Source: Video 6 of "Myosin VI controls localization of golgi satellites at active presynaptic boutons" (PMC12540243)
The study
The authors image Golgi satellites, small Golgi-related organelles, in cultured rat hippocampal neurons and ask how they are distributed, transported and positioned in axons.

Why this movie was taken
It belongs to a test of the role of F-actin. Dissociated neurons (DIV 16-17) were treated with latrunculin A (5 µM, depolymerizes F-actin) for 30 min before filming; solvent-treated cells are in a separate movie. Green: St3gal5-GFP, an overexpressed Golgi satellite marker. Red: endogenous actin tagged with TagRFP by CRISPR/Cas9 knock-in. Single panel, live confocal, single focal plane, 2 frames per second for 3 min; printed clock in min:s, 00:00 to 03:00. Scale bar 5 µm. The matching figure describes proximal axons; the side nearer the cell body is not marked. Other red processes cross the field and are not identified.

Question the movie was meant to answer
How do the Golgi satellites behave along the axon after latrunculin A treatment?

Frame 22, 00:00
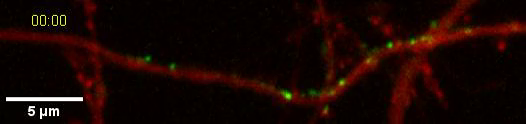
This neuron carries glycosylation machinery far from its soma: Golgi satellites, marked by the sialyltransferase St3gal5-GFP, are small membrane organelles thought to modify membrane proteins locally. The movie opens on a title reading "control", whereas the listing gives it as latrunculin A, so the axon is read here as solvent-treated, with its F-actin presumably intact. In axons such organelles generally travel on microtubules, pulled outward by kinesins and back by dynein. Actin can oppose them: in dendrites, F-actin patches stall lysosomes as a physical barrier and through myosin Va tethering (PMC6669925), and recruited myosin-V stalls kinesin-driven cargo, immobilizing and clustering it at the axon initial segment (PMC5581344). A control axon should therefore show how much stopping is normal.

The axon is continuous and its TagRFP-actin rather even, without prominent patches; because the tag labels monomers as well as filaments, this cannot show where F-actin is. Satellites are abundant but uneven: two bright ones sit on one stretch, a long segment beyond them is nearly empty, and most gather around the bend and toward the crossing processes, where a few could belong to another neurite. Many lie along the axon's edge. Their motility cannot be judged from a single frame.

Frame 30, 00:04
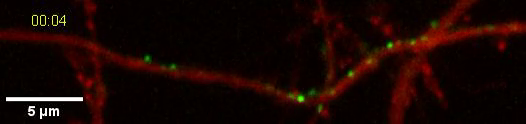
Satellites in this control axon divide into moving and stationary ones. The bright satellite at the bend advances steadily by almost 1 µm in 4 s (about 0.2 µm/s), with a fainter signal following it. A second satellite, on the slope beyond the bend, travels a similar distance the same way, pausing in the last second. A dimmer one past the crossing neurites barely moves for about 2 s, then makes a faster run, covering about 1.5 µm in total. Directed runs along the axon fit microtubule motors better than diffusion. The shared direction suggests one motor type, but whether kinesin or dynein is unknown without the soma side.

The pair on the sparse stretch and the satellites near the crossing stay put. With F-actin presumably intact, an actin barrier or myosin tether could hold these, as reported for dendritic lysosomes (PMC6669925). Microtubule-bound tethers and opposing or inactive motors would look the same here.

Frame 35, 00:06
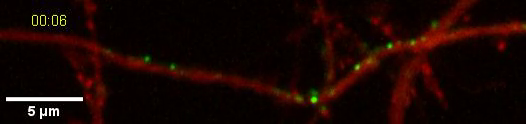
Transport among the clearest satellites stays one-directional but uneven, with three travelling the same way at different paces. The bright St3gal5-GFP satellite speeds up to roughly 0.35-0.4 µm/s as it rounds the bend and draws level with a dimmer satellite at the axon's edge, which itself shifts only slightly. The two now abut but are still distinct, so they may be on separate microtubule tracks; nothing shows docking or fusion. The faint signal behind the bright one follows more slowly.

The satellite on the slope barely advances for about 1 s, then hops ahead, while the dim one past the crossing covers about 1.7 µm, near 0.85 µm/s. This spread of speeds probably reflects differences in motor engagement or local obstruction from one satellite to the next. The pair on the sparse stretch and the satellites at the crossing remain fixed, so pausing and stable positioning are part of this axon's ordinary state, whatever holds them.

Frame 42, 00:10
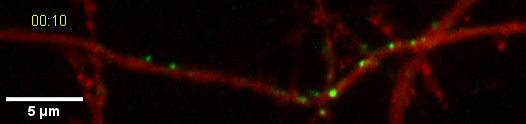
The bright St3gal5-GFP satellite overtakes its neighbour at the bend, so their contact was a pass rather than docking. It covers another 1.4 µm or so onto the slope, about 0.35 µm/s on average but unevenly, slower before 00:08 than after. The dimmer satellite at the axon's edge stays behind, shifting only about 0.2 µm, which supports separate tracks, or one organelle unattached to any track. The bright satellite ends on top of a faint St3gal5-GFP patch that had not moved; at this resolution it could be passing, stopping or merging there.

The satellite on the slope advances about 0.5 µm, then stalls for the last second, another start-stop run in the same direction. The fast one past the crossing is no longer visible, having been close to the edge of the imaged stretch at 00:06. The sparse pair and the crossing satellites hold position, so a static satellite can stay in place even as a larger-looking one moves past it. Retention thus acts on single organelles rather than blocking the whole axon; actin, motors or membrane tethers could each do this.

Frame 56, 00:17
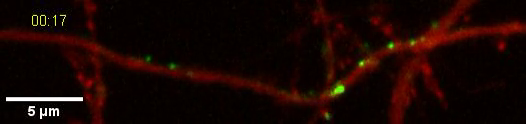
The leading bright satellite nearly stalls just past the bend, and a second one catches up with it, so satellites gather here because one slows while another keeps coming. The leader advances only about 0.5 µm in 7 s, well below its earlier 0.35 µm/s. The faint follower runs about 2 µm around the bend, passes the dim edge satellite, brightens, and reaches the leader. The brightening could mean it came into focus or picked up material from the edge satellite, which fades meanwhile.

The two were still distinct a second ago and now form one elongated St3gal5-GFP signal. They probably abut; fusion cannot be resolved. A shared obstacle or pausing site, such as an actin mesh or a microtubule end, might hold both, but the leader could simply have lost motor engagement.

The slope satellite remains stalled, and the sparse pair and crossing satellites stay essentially fixed. Stopping and local clustering are therefore common in this control axon even without any manipulation of actin.

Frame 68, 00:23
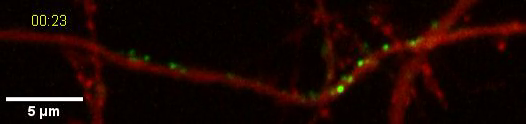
The paired satellites past the bend separate again, and the follower has probably overtaken the leader. By 00:19 a dimmer St3gal5-GFP signal leaves the front of the bright one, pulls about 0.9 µm ahead, then nearly stops. It continues the follower's approach with a similar brightness, while the bright satellite hardly moves. Full fusion is thus unlikely, though a brief exchange of membrane, or a fragment pulled off the leader, cannot be excluded.

Behind the sparse pair, a dim satellite appears near the far crossing neurite and runs about 2 µm in 3 s in the prevailing direction, slowing before it reaches the pair, which stays put.

Two satellites go the other way. The one just before the main crossing creeps about 0.3 µm, and a dimmer one just beyond it closes about 0.6 µm on its fixed neighbour and joins it by 00:23. The fixed neighbour argues against field drift. These slow reversals fit an opposing motor, or for the shorter one a tethered organelle being dragged. Both directions thus operate in the control axon, and a fixed satellite gathers others around it.

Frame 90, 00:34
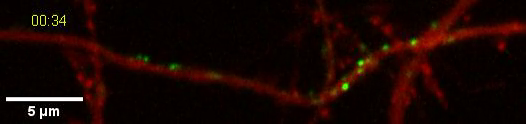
The main crossing now releases a satellite, so satellites held there are not locked in place. A dim St3gal5-GFP signal separates from the fixed satellite by 00:28-00:29 and travels about 2 µm beyond it by 00:34, near 0.3-0.4 µm/s, while the bright resident stays. It may be the one that had just joined, now going the opposite way, which would require a change of motor activity, but the two overlapped and identity is uncertain.

Elsewhere satellites keep piling up behind stationary ones. The dimmer satellite beyond the bend creeps about 0.3 µm over most of the interval, then jumps roughly 0.5 µm in the last 2 s and ends beside the stalled slope satellite, still distinct from it. This creep-then-run pattern probably reflects a motor engaging fully or escaping an obstacle. The bright satellite advances about 0.5 µm by 00:30, mostly between 00:25 and 00:28, then eases back slightly.

On the sparse stretch, the dim newcomer creeps another 0.5 µm and stops against the first of the fixed pair. Such repeated stops suggest shared retention sites or blocked tracks, for which F-actin is one candidate among several.

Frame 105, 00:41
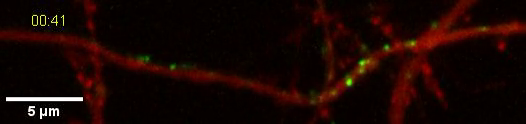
Short-range creep, stable stops and a sustained run coexist in this control axon. The satellite released from the main crossing keeps going in the prevailing direction, covering another 2 µm at about 0.3 µm/s, diffuse at first and sharper by 00:41. Its slow, steady course suggests continuous motor pulling against drag rather than free diffusion.

The bright St3gal5-GFP satellite advances again by about 0.3 µm, most of it in the first 4 s. This makes its earlier recoil a brief setback rather than a lasting reversal, and such slow, interrupted progress probably reflects weak motor engagement or drag from a tether. The slope satellite and the dimmer one behind it stay together almost unmoved, so that small cluster now looks like a retention site rather than a brief encounter.

The fixed pair and the newcomer abutting the first of them still hold. Microtubule transport evidently runs past satellites that stay parked, so what parks them, an actin mesh, myosin or another tether, must act selectively.

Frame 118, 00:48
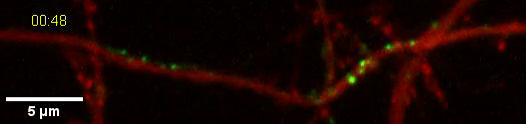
Fast transport in the opposite direction now appears in this control axon. Beyond the main crossing, the satellite released there reaches the distant part of the imaged stretch by 00:42-00:43, where its signal spreads and resolves into three. One continues outward in the prevailing direction; one stays and starts to creep back; and one runs the opposite way, about 4.8 µm in 4 s, near 1.2 µm/s, passing the fixed crossing satellite to end beside the satellite before it. The returning signal was probably an oncoming organelle met there, although division of one organelle is possible. Its speed is consistent with an opposing microtubule motor.

Satellites also feed into the sparse stretch. An elongated St3gal5-GFP signal appears at the far crossing by 00:43, rounds up by 00:46 and runs about 1.2 µm in 2 s, faster in the last second. Ahead of it, the earlier newcomer and the first of the fixed pair merge into one spot by 00:43, after which a dim satellite slips out and drifts toward the second. The bright satellite moves about 0.3 µm after a pause, while the slope cluster stays put. Retention therefore remains selective amid two-way traffic.

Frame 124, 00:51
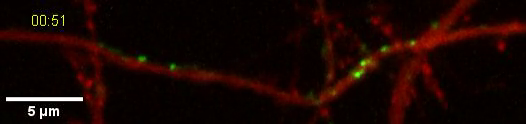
A second satellite now joins the resident at the same spot on the sparse stretch, strengthening the case for a local retention site in this control axon. The incoming St3gal5-GFP satellite covers about 0.9 µm in 1.5 s, then slows as it closes on the first of the fixed pair. The two form an elongated signal by 00:50 and a single, brighter one by 00:51, without visibly displacing the resident. That could be overlap on adjacent tracks, tethering or fusion, which this resolution cannot separate.

The bright satellite advances about 0.5 µm, with its largest step at the end, and abuts the dimmer member of the slope cluster, which stays put. Farther along, the satellite before the main crossing, just met by the fast opposite-running one, creeps about 0.3 µm the same opposite way, while its fixed neighbour holds. The arrival may have joined and pulled it, or the timing may be chance. Opposing motors therefore act on several satellites here, and retention has to withstand pulls from both sides.

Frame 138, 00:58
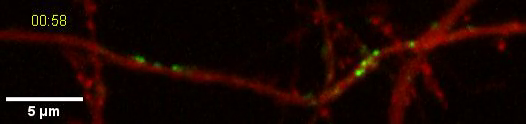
The satellites that coincided on the sparse stretch come apart again, so stable fusion is unlikely and that site retains organelles only temporarily. By 00:53 the single St3gal5-GFP spot has resolved into two. The leading one edges ahead, slips back slightly, then pulls about 1 µm clear by 00:58, while the other holds the original position. Whether the newcomer passed or the resident was released is unclear, and the smaller unit could also be a fragment. Behind them, a diffuse signal sharpens by 00:54, advances unevenly at about 0.3 µm/s and joins the remaining satellite by 00:58, refilling the site.

Two satellites retreat in the opposite direction. The one before the main crossing moves about 0.6 µm, mostly before 00:54, and nearly meets the slope cluster; the dim one far beyond the crossing backs about 0.8 µm, while the fixed crossing satellite stays. Such sustained reversals make recoil less likely and an opposing motor more likely. Clustering thus draws on both directions, and in this control axon retention looks like reversible capture or stalling.

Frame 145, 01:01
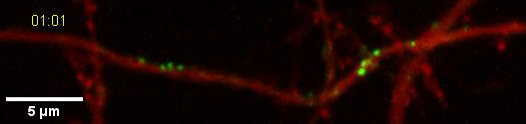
Release and capture now move satellites along the sparse stretch, from the first site to the second of the long-fixed pair. The dim St3gal5-GFP satellite that had just left the first site speeds up as it closes on this resident. By 01:00 two satellites overlap there, and within half a second they pull apart. Going by brightness, the newcomer probably passed and stopped beyond, having covered about 1.4 µm, while the resident slipped back about 0.3 µm, its first clear shift. An identity swap, with the resident pushed forward instead, cannot be excluded. Backward slippage could reflect a loosened tether or opposing motors.

Meanwhile the signal at the first site splits again: a second satellite runs about 1.2 µm, reaching at least 0.6 µm/s as it comes up behind the resident, and one stays put. Beyond the bend, the bright satellite gains only 0.1-0.2 µm.

Successive departures and renewed crowding favour reversible retention as the normal behaviour of this control axon. A barrier that each satellite can cross after a delay, such as a loose actin mesh, would fit, as would tethers that let go one at a time.

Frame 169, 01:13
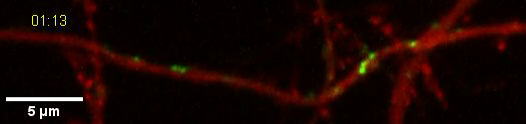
Satellites compact into tighter groups while dimmer ones keep leaving them, so clusters in this control axon are leaky. On the sparse stretch, the rearmost of the three St3gal5-GFP satellites near the second site closes on the resident by 01:03. The trio bunches, partly respaces by 01:07, and ends as one elongated signal, its leading edge only about 0.3 µm farther on. From just ahead of it, a diffuse dim satellite travels almost 3 µm into the empty segment between 01:05 and 01:11, near 0.5 µm/s. Probably these cargoes differ in motor or tether engagement.

The satellite left at the first site creeps back about 0.4 µm, so that long-stable position is not rigid. Weak opposing pull or a yielding tether could explain this.

Beyond the bend, the reversing satellite moves another 0.3 µm toward the slope cluster. A dim signal departs it the other way by 01:04 and drifts about 1-2 µm toward the main crossing, fading as it nears it. The main-crossing satellite stays put, and the dim one far beyond creeps back about 0.5 µm. Retention and both directions of transport thus operate side by side.

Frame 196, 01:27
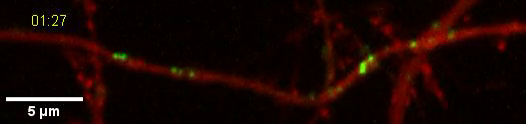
Traffic from both directions brings satellites together at new places in this control axon, so meetings do not require a fixed anchoring site. The satellite left at the first site keeps retreating, by about 0.3 µm up to 01:22 and roughly another 0.6 µm by 01:27. A fresh St3gal5-GFP satellite appears at the far crossing by 01:23-01:24, elongated along the axon, runs more than 2 µm in about 3 s in the prevailing direction, and ends against it. Sustained retreat makes weak recoil less likely and an opposing motor more likely.

The main crossing, its satellite brightened since about 01:15, releases a unit at 01:21. This runs about 1.6 µm in 3 s and stops beside the satellite that has been creeping back from far beyond, a second head-on meeting. The resident stays.

The trio at the second site separates again: its leader advances about 0.5 µm, mostly between 01:18 and 01:24, while the others hold, so they had not stably fused. In the slope cluster, the bright satellite and its immediate neighbour become one elongated signal, unresolvable as overlap or fusion. Capture, release and bidirectional movement thus form one continuing cycle.

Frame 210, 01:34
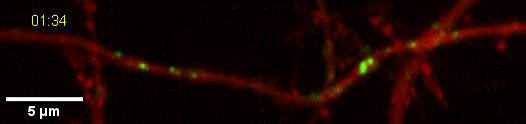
The meeting of satellites near the far crossing proves transient: the group comes apart within about 3 s, and most of it resumes travel in the prevailing direction. One St3gal5-GFP satellite pulls ahead from 01:28, covers about 1.2 µm by 01:31, then stops. The brighter remainder splits by 01:30, one part following more slowly and merging optically with the stopped leader by 01:34. The apparent pair therefore held at least three units, or one divided. A satellite stays at the axon's edge, having backed about 0.3 µm by 01:31 and almost nothing since.

The two runners halt close to where the first site lay, judging from the earlier retreat. Repeated stopping there supports a local retention site in this control axon, perhaps an actin patch, a synaptic contact or a microtubule-associated feature.

At the second site, the trio's leader slips back about 0.4-0.5 µm by 01:30 and recovers by 01:33, consistent with opposing motors or an elastic tether. The slope cluster and main-crossing satellite hold, and the pair that met beyond the crossing remains there. Directed runs and selective stopping are thus interleaved within seconds.

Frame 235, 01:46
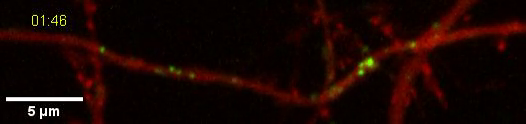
Crowded satellites are not locked together in this control axon: both the slope cluster and the sparse-stretch groups release or rearrange members. The elongated St3gal5-GFP signal on the slope starts to resolve by 01:42. The bright satellite moves about 0.6 µm forward, joining the front member by 01:46 and leaving two dimmer units almost in place. At least three organelles had probably overlapped, though fragmentation is possible.

On the sparse stretch, the pair near the first site separates by 01:36. Its front member moves on into the second-site group by 01:38, and by 01:43 a dim satellite emerges ahead of that group and runs about 2.7 µm in 3.5 s, near 0.8 µm/s, into the empty segment. Probably this is one organelle threading through the parked ones, though release of a resident would look alike. The other creeps up with a setback.

Beyond the crossing, a satellite leaves the head-on pair at 01:34 and runs about 4 µm to the edge of view by 01:40 (0.65 µm/s), while its partner keeps backing. The axon-edge satellite retreats about 1.2 µm by 01:42 and halts at the far crossing. Retention therefore acts on individual organelles.

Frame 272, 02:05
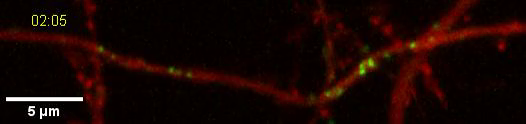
Two satellites cross the long-empty segment, so this control axon moves some organelles several micrometres past others that stay parked. The runner from the second site can be followed, dimming and brightening, to the far side of the bend by 02:00, about 6 µm at 0.4-0.5 µm/s, where it stops. A second, dim St3gal5-GFP satellite leaves the front of the second-site group at about 01:51 and covers some 9 µm in 13 s, near 0.7 µm/s, drawing level with the first and reaching slightly beyond it by 02:05. It leaves after the first-site remnant had joined that group at 01:48, so it may be this organelle passing through.

The slope cluster also lets one go. Until 01:55 its bright satellite carries a dim shoulder at the front; this stretches forward by 01:59 and by 02:02 stands about 1 µm ahead, then barely advances. It was probably the front member pulled free, though a budding fragment could look similar. The two behind draw together.

A newcomer from the far crossing passes the edge satellite and stalls by 02:00. The second-site residents stay. Free running and firm stopping thus coexist on one stretch.

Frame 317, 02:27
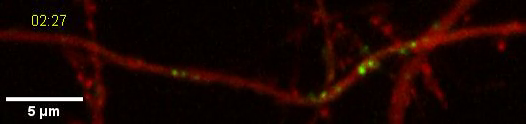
Satellites in this control axon switch travel direction and restart after pauses, so a stop need not mean permanent anchoring. The St3gal5-GFP satellite that had rounded the bend reverses, backing about 1.2 µm by 02:16 to a faint signal already at the bend. It stays there until about 02:23, and by 02:27 stands roughly 0.9 µm forward again, probably under alternating motor activity.

The dim satellite that had caught up with it goes on to the slope cluster by 02:08. From there a dim signal comes back between 02:11 and 02:22, crossing about 3 µm to the bend. It may be the same organelle turned round by a blocked path, or another released by the cluster; either could be the one that then restarts.

The edge satellite's halt at the far crossing was only a pause: it retreats another 1.4 µm by 02:18, faster after 02:12, fading at the end, probably by leaving focus. The satellite freed from the slope cluster gains about 1 µm by 02:14 and parks just behind the fixed main-crossing satellite. At the second site, the leader shifts back and forth while its followers barely move, as a yielding tether or opposing motors could allow.

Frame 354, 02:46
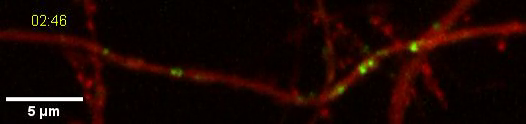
A moving satellite passes a resident patch and probably a whole cluster, so a retention site in this control axon stops some organelles and lets others through. The St3gal5-GFP satellite that had restarted at the bend crosses the stationary diffuse patch on the slope by 02:33, continues as a separate spot at about 0.3-0.4 µm/s and reaches the rear of the slope cluster by 02:38. By 02:42 a dim satellite lies ahead of the front member, on nearly the same path. Passage is the simplest reading, though release of a resident remains possible. The patch it crossed brightens by 02:46.

At the main crossing, traffic converges from both sides. The parked satellite closes about 0.3 µm by 02:30, waits roughly 10 s, then joins its fixed neighbour as one bright signal, while the dim one that has crept back from far beyond arrives at its other flank. Another unit leaves there at 02:38 and runs over 3 µm in 8 s, with a short pause. The neighbour itself does not shift.

The rear two at the second site also draw together, and a newcomer enters stepwise from the far crossing after 02:36. Capture and release balance.

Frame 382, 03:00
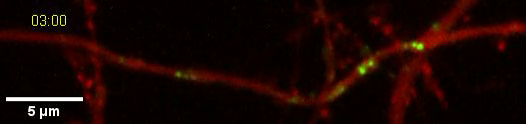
The control axon ends with traffic still running both ways. A satellite leaves the patch at the foot of the slope and travels back around the bend, about 3 µm in 13 s (0.2-0.25 µm/s), opposite to the prevailing direction. The St3gal5-GFP signal first stretches along the axon, then its trailing part stays as a patch while the other moves off, so two organelles were probably superimposed. Beyond the main crossing, the last unit to leave continues outward another 3 µm.

The satellites that had coincided at the main crossing shift slightly forward by 02:55 and resolve by 02:57 into two, the leading one about 0.4 µm ahead. They had not stably fused, and even this long-fixed position can yield; either the arrival passed or the resident was displaced. The dim satellite that had emerged ahead of the slope cluster comes up behind them.

The newcomer from the far crossing runs roughly 1 µm by 02:53, then stalls and dims. At the second site, the rear two separate again, while the slope pair holds. Long dwell, occasional runs and reversible clustering therefore persist unchanged in kind, and what holds the residents is not reported by this movie.

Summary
The file opens on a title reading "control", so this is taken as the solvent-treated axon, although the listing gives it as latrunculin A; a companion file carries the latrunculin A title. Golgi satellites, marked by St3gal5-GFP, are abundant here and spend most of their time parked, with stops of seconds to minutes interrupted by runs that fit microtubule motors. The bright satellite left the bend at the start, overtook a neighbour by 00:10 and joined the slope cluster, where a bright group remained from 00:51 to 03:00. Satellites entered from the far crossing (00:17-00:23, 00:43-00:51, 01:23), stopped near two sites on the sparse stretch, and some went on, two of them across the long-empty segment (01:43-02:05). The main crossing released units outward at 00:28, 01:21 and 02:38. Most long runs shared one direction, but others went back: one at about 1.2 µm/s (00:43-00:47), others slowly for tens of seconds, and one around the bend at the end. Groups formed and came apart at every site. Retention was mostly reversible.

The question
The movie cannot show how satellites behave after latrunculin A; it gives the baseline. In this axon about 70% of the positions occupied by marker are still occupied 10 s later, and the second site, the slope and the main crossing hold satellites for nearly the whole 3 minutes. In the companion latrunculin A movie, few satellites are in view at once, and most cross the roughly 36 µm field at 1.2-1.5 µm/s, pauses of a few seconds included; only about 2% of occupied positions are still occupied 10 s later. The contrast is in the direction expected if F-actin holds satellites, as reported for dendritic lysosomes, where F-actin patches stall cargo and myosin Va tethers it (PMC6669925). With one axon each, different satellite numbers, no pre-drug period and no measure of filament loss, it is suggestive, not proof.

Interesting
First, satellites stop repeatedly at a few places while their occupants change (00:51-01:34, 02:38-02:57). These could be actin patches, presynaptic contacts or microtubule ends. I am fairly sure the places recur; their identity is a guess. Imaging an F-actin probe and a presynaptic marker with St3gal5-GFP, comparing stops with randomized positions, then adding latrunculin A to the same axon, would test it.

Second, satellites meet and separate, and some appear to pass through parked groups (00:17-00:19, 01:38-01:43, 02:38-02:42). Separation is well supported; that the same organelle emerges is likely, and membrane exchange is uncertain. Photoconverting one satellite would settle identity and transfer.

Third, single satellites differ sharply: neighbours on one stretch stay parked, creep back or run past. A myosin-V-type tether on only some of them could explain this, since recruiting myosin-V stalls kinesin-driven cargo in other work (PMC5581344), but opposing microtubule motors are equally plausible. Blocking myosin V and dynein separately, with the initial segment marked for orientation, would tell them apart.

